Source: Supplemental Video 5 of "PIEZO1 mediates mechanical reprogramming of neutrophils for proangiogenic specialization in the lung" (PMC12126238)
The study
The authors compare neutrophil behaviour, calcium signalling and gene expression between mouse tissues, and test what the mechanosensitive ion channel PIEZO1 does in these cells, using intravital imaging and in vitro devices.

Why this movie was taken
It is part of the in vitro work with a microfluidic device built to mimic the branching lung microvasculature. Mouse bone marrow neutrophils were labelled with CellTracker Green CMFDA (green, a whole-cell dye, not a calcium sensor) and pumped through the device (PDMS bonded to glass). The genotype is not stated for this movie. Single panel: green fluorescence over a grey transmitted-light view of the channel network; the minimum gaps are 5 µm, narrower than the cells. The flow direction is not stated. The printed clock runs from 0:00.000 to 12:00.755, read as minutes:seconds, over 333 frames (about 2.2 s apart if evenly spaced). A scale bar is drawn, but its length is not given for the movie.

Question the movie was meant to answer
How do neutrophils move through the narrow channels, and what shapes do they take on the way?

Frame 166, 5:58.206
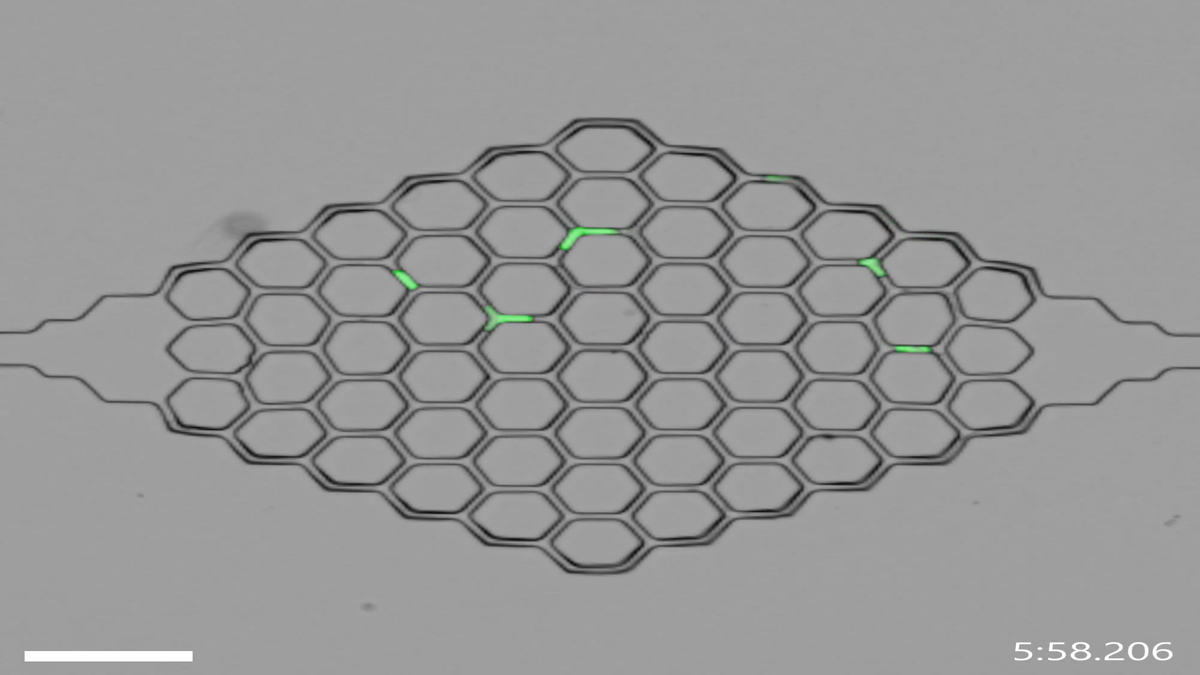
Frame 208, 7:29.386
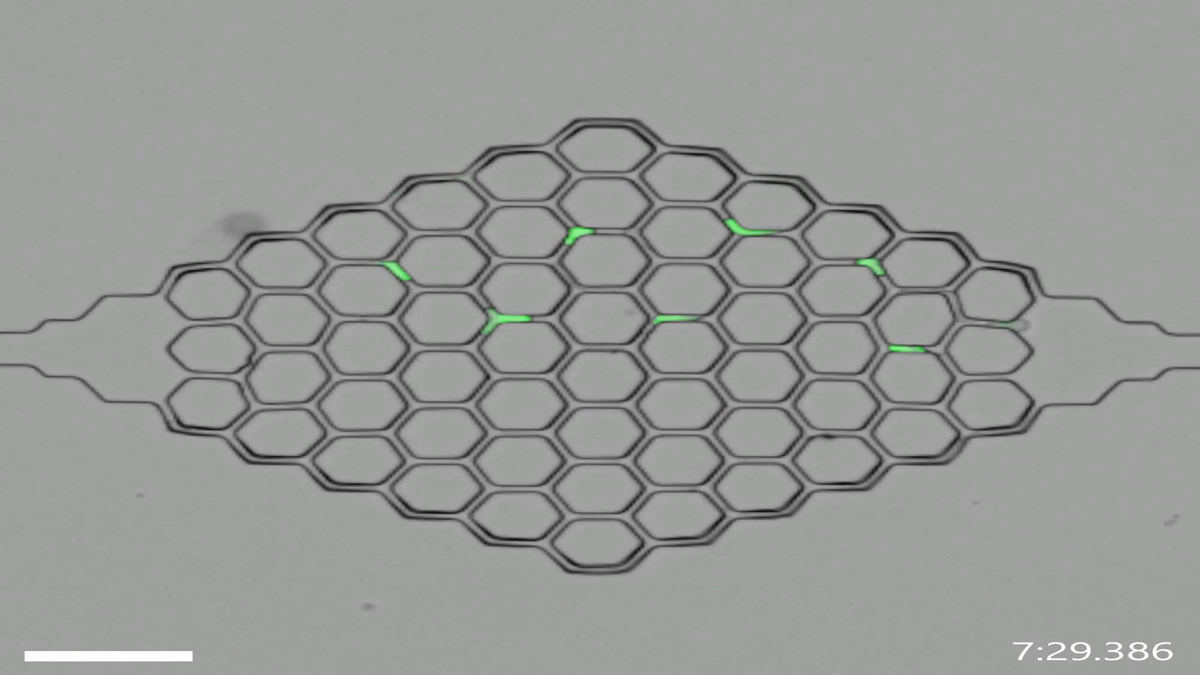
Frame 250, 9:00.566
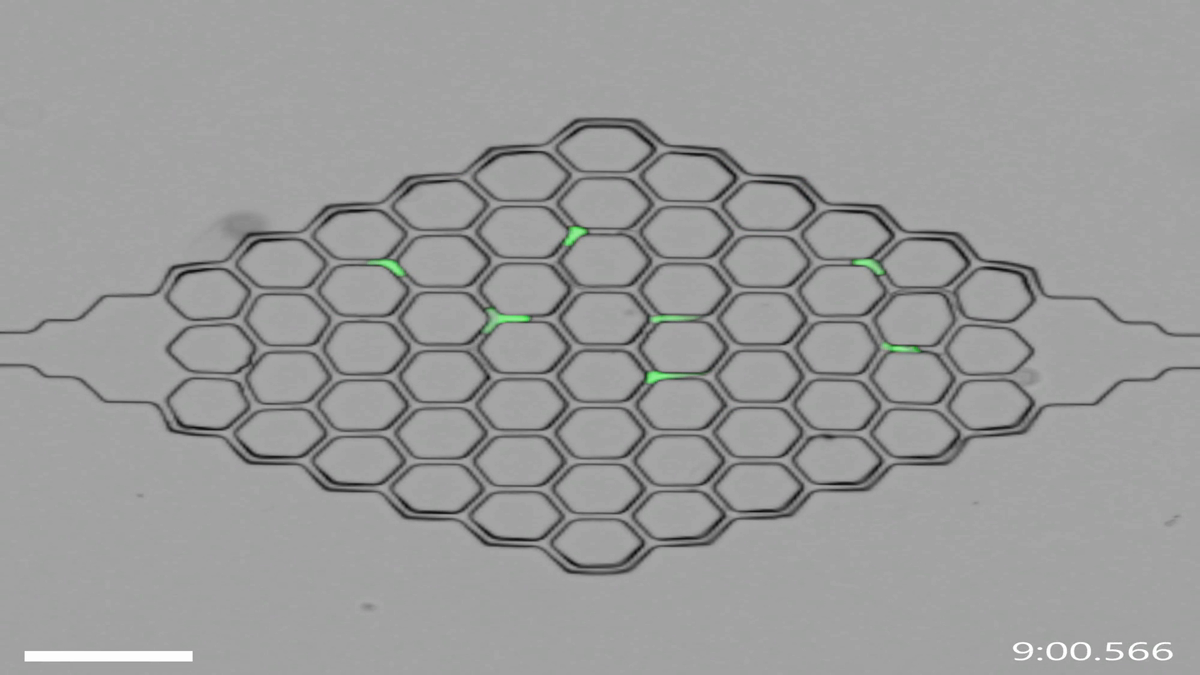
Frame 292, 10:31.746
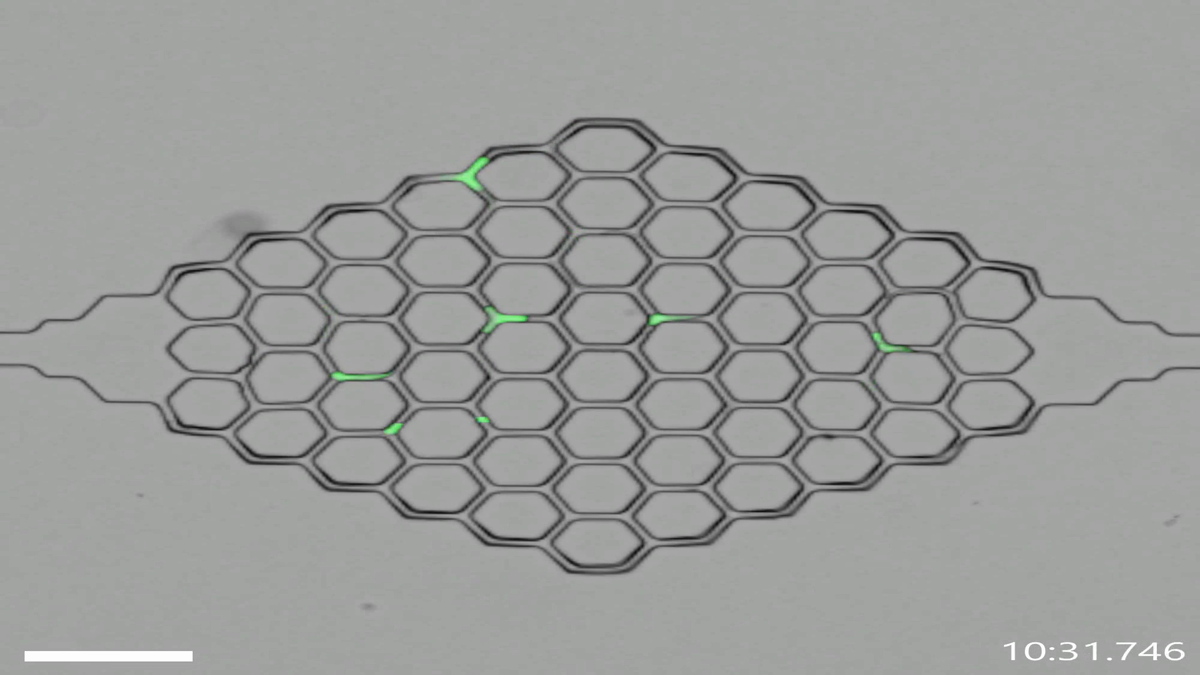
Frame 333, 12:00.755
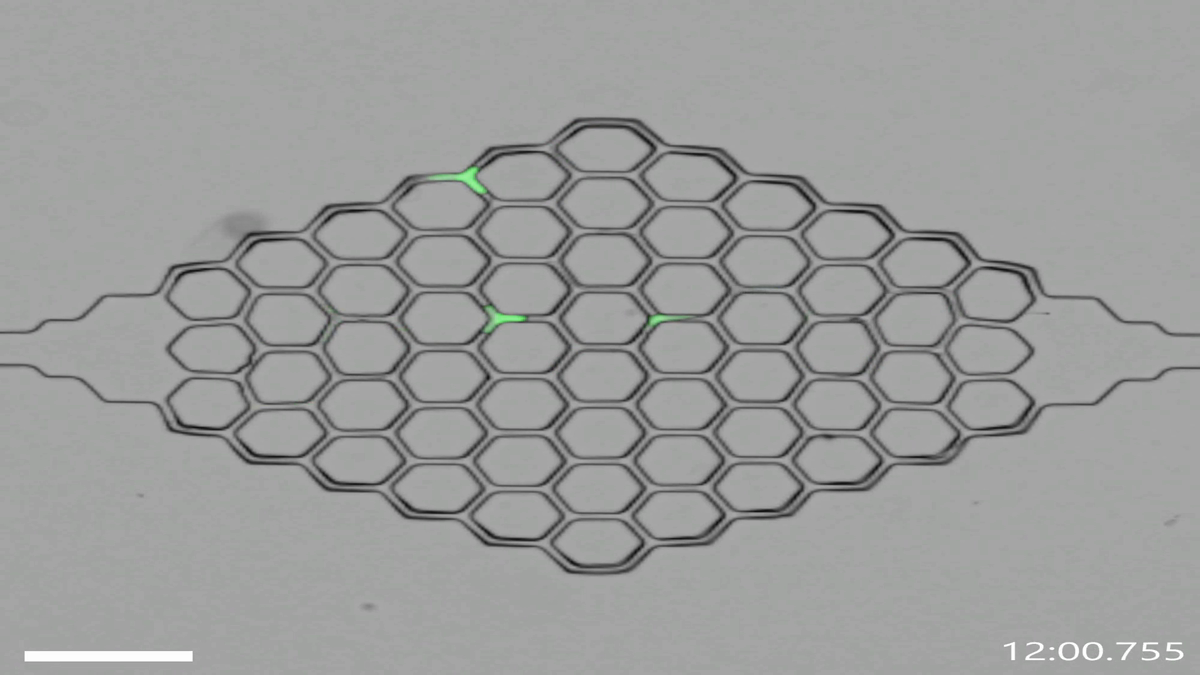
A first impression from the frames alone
A dim strand with a separate tip stays at the corner after most of a neutrophil's signal is swept away. At 10:38 a cell packs in behind the smallest cell. At the next sampled step about two thirds of the combined signal is gone, and a thin dim strand with a separate tip persists about 40 s while other cells pass, then goes with a large newcomer by 11:24. Squeezing plus a push from behind could tear off an anucleate piece or pull out a tether, giving a purely mechanical route to neutrophil fragments. It could also be an intact cell that leaked dye, or a small cell thinned out.

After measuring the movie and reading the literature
Jammed neutrophils lose dye but stay put
In 2 of 10 cases where a second cell ran into a stuck neutrophil, the stuck cell lost most of its dye within seconds while its outline stayed in the channel, which looks like a cell bursting or leaking in place rather than being carried away.

First, what could not be tested: no dye here marks membrane integrity or the nucleus, so bursting, sealing and 'anucleate' are inferences.

The observation holds. A neutrophil sat in one segment and crept to a fork, with steady dye from about frame 40 to 294. At 295 another cell packed in behind. One frame later only a front tip and a dim strand remained, 80% below the combined signal and 59% below the resident alone. The loss was in the middle: the tip kept its signal while the corner body lost about 80%. Both pieces stayed 26-28 s, including while two cells passed, until a large newcomer covered the corner.

Did the body leave or only its dye? I compared the dark outline in transmitted light with the dye. In 13 ordinary departures with enough contrast, the outline fell to 11% or less by the second frame. Here it stayed at 64-87% while the dye was at 22-37%. A second cell, hit at 324, faded over about three frames to 4-7% of its dye while 48-84% of its outline remained to the end. That favours dye loss in place (about 70%) over tearing (about 20%).

Evidence against: corner contrast dipped for three frames after the event; passing cells fit through, so little volume remained; the second outline is faint by eye; and at the same corner an outline after frame 315 faded with no visible cell passing, which leaves some role for compression.

The cause is open. Of 10 such hits, 2 ended this way. In 3 the resident kept at least 83% of its signal, in 3 the newcomer simply stayed, and in 2 both left. The same resident survived an earlier hit. One cell lost dye without a counted hit. So a push is neither sufficient nor clearly necessary.

The source paper reports deformation and retention; the passages read, Figure 5 and the supplement text mention no breakage or device viability check. Released contents could reach collected cells and matter for their RNA comparison; that is inference from two cells in one movie.

The nearest paper opened, PMC12376581, already shows fragment shedding and lysis at capillary-sized forks in tumour cells, and shedding in monocytes and macrophages. What is left as new is a neutrophil losing its dye in place as the next cell arrives: a new case of a known kind, 2 of 10 hits.

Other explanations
1. Scission: the newcomer carries the body away, leaving front and rear fragments. About 20%. For: earlier neck, tip signal kept, tip and strand apart at 301, passing cells fit through. Against: the dark contrast of the body footprint stays at 64-87%, both ends must tear at once, and the second cell fades gradually. A mixed case, leak plus a pinched-off tip, is possible.

2. Tether or stretched intact cell. About 3%. For: a faint thread could be missed. Against: 59% of a whole-cell dye is lost; stretching alone should not remove it.

3. Focus change or flattening. About 3%. For: optical section not stated. Against: reference cells and walls stable.

4. Compression ghost. About 2% for the main green pieces and a possible contribution to lingering transmitted contrast. Against: tip moves, pieces return after cells pass, 13 control departures clear by frame two. After frame 315 at this corner, contrast stayed 88-111% for six frames with 2-3% green and then faded without a visible passing cell; whether that is compression, the newcomer's ghost or the first remnant is unresolved.

5. A different poorly labelled cell. About 2%. Dim cells exist at the inlet (frames 203-225), but these remnants line up with the resident's own ends.

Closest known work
Nearest: PMC12376581 (opened by keyword passages). Tumour cells, and also monocytes and macrophages, shed nucleus-free fragments in capillary-sized bifurcations, and lysis there is reported as loss of calcein. Same: fork, squeezing, dye loss or shedding. Left as new: neutrophils, and onset when a following cell packs in behind, with the outline staying; 2 cells only.

PMC13419584 (preprint, keyword passages): anuclear neutrophil cytoplasts in LPS-inflamed lung capillaries, with mechanosensitive-channel and PAD dependence. Differs: continuous motile bodies, explicitly not dispersed fragments, and not dye loss.

PMC5470826 (keyword passages): human neutrophils in a microcirculation mimetic stayed highly viable after passage. Differs: no breakage in the passages read; this speaks against frequent rupture.

PMC4928115 (abstract only): tethers and slings of rolling neutrophils. PMC6680784 (abstract only): deliberate lysis at sharp constrictions.

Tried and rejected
Global dimming: rejected by reference cells. Compression as the source of the main green pieces: rejected. Slow leak or bleaching before the event: rejected from frame 40. Even leak from the whole cell at once: rejected, the tip kept its signal. Body swept away, my closest rival in the first draft: weakened by the added transmitted-light controls. 'A push is enough': rejected, 8 of 10 hits did not do it. Low-contrast departures (frames 52, 138, 205, 273; one at 273 reads 50-104% on a pre-value of only 312) were not used as controls; including them would blur the contrast. A large-box signal for the early hit was unreliable because of background steps.

